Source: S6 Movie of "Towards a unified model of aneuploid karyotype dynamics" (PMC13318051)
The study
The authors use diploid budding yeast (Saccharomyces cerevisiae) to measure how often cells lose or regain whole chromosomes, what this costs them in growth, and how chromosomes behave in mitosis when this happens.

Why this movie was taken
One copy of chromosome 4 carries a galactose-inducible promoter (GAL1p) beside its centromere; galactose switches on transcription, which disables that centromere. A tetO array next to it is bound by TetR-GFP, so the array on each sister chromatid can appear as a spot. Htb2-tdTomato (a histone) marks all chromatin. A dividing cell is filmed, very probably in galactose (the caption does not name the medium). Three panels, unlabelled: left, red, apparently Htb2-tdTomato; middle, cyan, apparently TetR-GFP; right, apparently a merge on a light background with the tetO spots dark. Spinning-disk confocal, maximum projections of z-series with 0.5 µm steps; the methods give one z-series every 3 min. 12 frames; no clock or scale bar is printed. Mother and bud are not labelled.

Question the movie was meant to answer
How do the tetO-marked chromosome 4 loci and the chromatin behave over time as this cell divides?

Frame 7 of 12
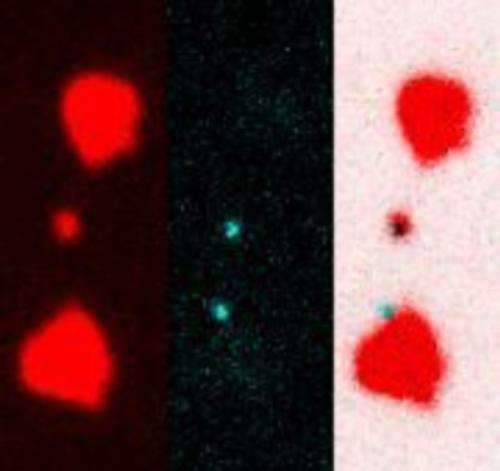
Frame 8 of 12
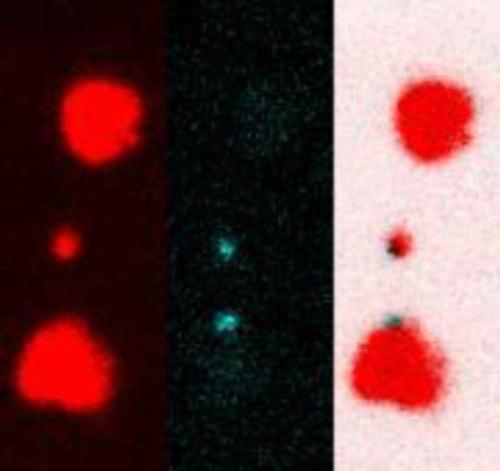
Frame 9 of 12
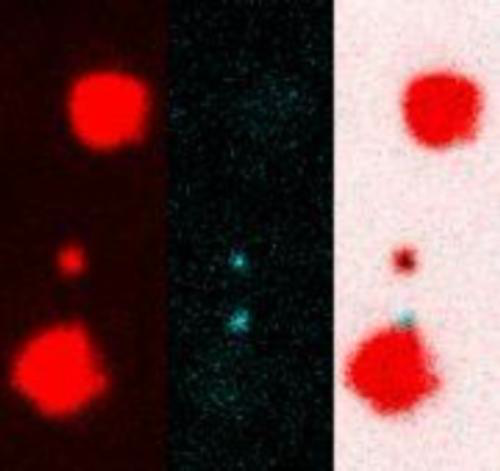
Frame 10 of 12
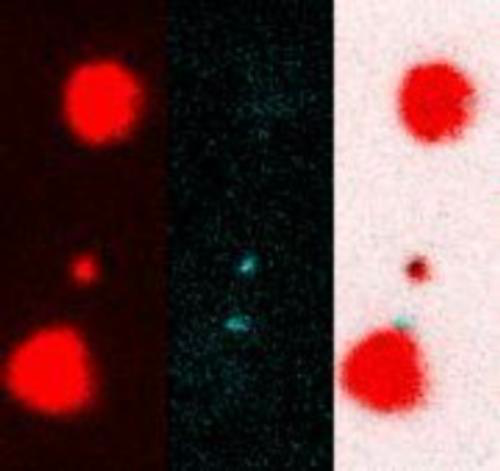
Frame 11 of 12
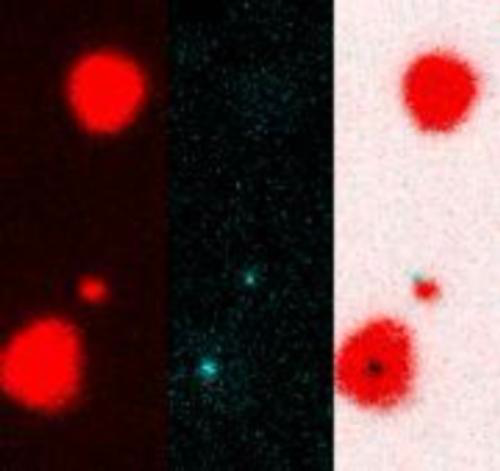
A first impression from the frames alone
Abrupt departure: the body leaves its parking place just as the upper nucleus loses a renewed point. Seen: in frame 7 the upper chromatin has a point facing the body's side. In frame 8 that nucleus is round, and the body has made a clear step away from it while the spacing of the masses is nearly unchanged. The body then keeps moving the same way through frame 11, on a fairly straight diagonal path. Inference: the last link to the upper nucleus may have been released or cut between frames 7 and 8, later than the frame 5-6 loss of the visible thread suggests. Cytokinesis is a candidate trigger, because it can sever bridges or push chromatin off the neck. Established: budding yeast can delay abscission when chromatin spans the division plane (NoCut).

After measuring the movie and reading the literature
Stranded chromosome piece drifts toward the mother nucleus
In one filmed yeast cell, a small piece of chromatin carrying the chromosome 4 mark sits between the two new nuclei for about 18 minutes and then moves toward the lower (mother) nucleus, much as the source paper describes; the movie cannot show that a hidden last link was cut at that moment.

The deciding test, aligning the body's departure to closure of the bud neck, cannot be run: there is no membrane, ring or brightfield channel. What follows is one cell, and none of the five other movies has a histone-marked stranded body to compare.

One chromosome 4 centromere is disabled, and a small chromatin body carrying the marked locus lies between the separating nuclei. It stays near the same place in frames 2-7 (5-12 px per frame), then moves 16-22 px per frame toward the lower nucleus in frames 7-11; the TetR-GFP spot takes the same first large step. Distance from the upper nucleus reaches its minimum at frame 7 and then nearly doubles, while the nuclei are only 2.4% farther apart at that step. So a departure is seen.

Its abruptness is not established. When any breakpoint is allowed, the speed change has p=0.17 for histone and 0.071 for the spot. Measured from the lower nucleus there is no acceleration, and that gap was closing from frame 2.

The proposed late link is weaker still. The renewed point is a change of about 0.07 in tip ratio, within the range of unrelated corners; the lower nucleus dips in frame 8 too; and in S5 a nucleus stays pointed after its bridge has gone. After halo correction, a thread is clear in frame 5 (none of about 450 background lines as high), absent in 6 and 8, and in frame 7 borderline in the merge (0.046) but not in red (0.27). The body rounds between frames 6 and 7, before it leaves. A histone-poor link would escape this test.

The simplest account, by inference, is that a fragment already parted from the bud-side nucleus leaves the neck region and enters the mother, with cytokinesis a likely but untested trigger (0.6). A hidden link cut exactly at frames 7-8 gets 0.15, a pull through the lower sister locus 0.15, geometry or chance 0.10.

The source paper says most of this: bridges of this kind resolve only at cytokinesis, loci drift slowly back afterwards, and the fragment stays separate. Fig 8C prints this cell, including 18' to 21', and shows the fragment beside the mother nucleus at 69'. Timing bridge loss and abscission separately is established in yeast, and cell-wall closure as the severing force is stated for dicentrics. What remains is a possible lag of about 6 minutes between the last clear thread and departure, in 1 cell. I score it low.

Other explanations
Exclusive probabilities, summing to 1 with the best explanation.
(a) First reader: a last link to the upper nucleus, too faint to see, is cut between frames 7 and 8: 0.15. For: nub in frame 7, merge residual 4.6 (null fraction 0.046), facing tips of both nuclei drop in frame 8. Against: red residual 1.8 (0.27), no thread in frame 6 in either panel, tip differences of about 0.07 are within shape fluctuation, S5 keeps a point with no bridge, body rounds earlier.
(b) Pull toward the lower nucleus by a surviving link to the lower tetO sister: 0.15. For: approach from frame 2 at unchanged speed in that frame of reference, straight path, lower spot on the facing edge for most frames to frame 10. Against: no body-lower thread was established above halo (not run through the a check null); the lower spot is well inside the nucleus in frame 11 while the body stays out; never reincorporated (paper).
(c) Geometry or chance: cell rotation, projection, focus, or random variation in step size: 0.10. For: corrected p values of 0.071-0.76; nuclei move too. Against: at 7-8 both nuclei move less than 10 px while body and spot move 21.

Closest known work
PMC13318051 (source, opened): same cell, severing at cytokinesis and later slow drift; departure not timed. This is the nearest known result. What is left as new is only a possible lag of about 6 min between the last clear thread and departure, in 1 cell.
PMC12577367 (opened by passages): budding yeast Htb2 bridges after replication stress; bridge resolution, membrane ingression and abscission are timed, with a GFP-CAAX membrane marker. Same question of bridge loss against abscission; no stranded fragment in the passages read.
PMC8009378 (opened by passages): dicentrics; severing force comes from cell-wall closure after cytokinesis; no tracking of a freed body in the passages read.
PMC4318148 (not in the open collection): known only by title, cytokinesis breaks dicentrics at pericentromeric regions.
PMC5633387 (title and opening only): cytokinesis is harmful in top2-deficient yeast.

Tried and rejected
Fixed-breakpoint permutation (p=0.008 histone, 0.032 GFP): withdrawn as main evidence because the break was chosen by eye; the corrected test gives 0.17 and 0.071. Raw gap-line contrast for a frame 7 thread (11.4 red, 13.7 merge): mostly halo; the body-lower gap of similar width in frame 9 reads 10.9 and 6.9. Halo model and same-frame line null: keep frame 5, leave frame 7 borderline in merge only. Tip as evidence of a link: rejected using S5. Frame duplication: none, successive frames differ by 6-14 grey levels. Body area: unusable, bleaching and clipping. Not possible here: alignment to ring closure, NoCut or abscission block, raw z-stacks.

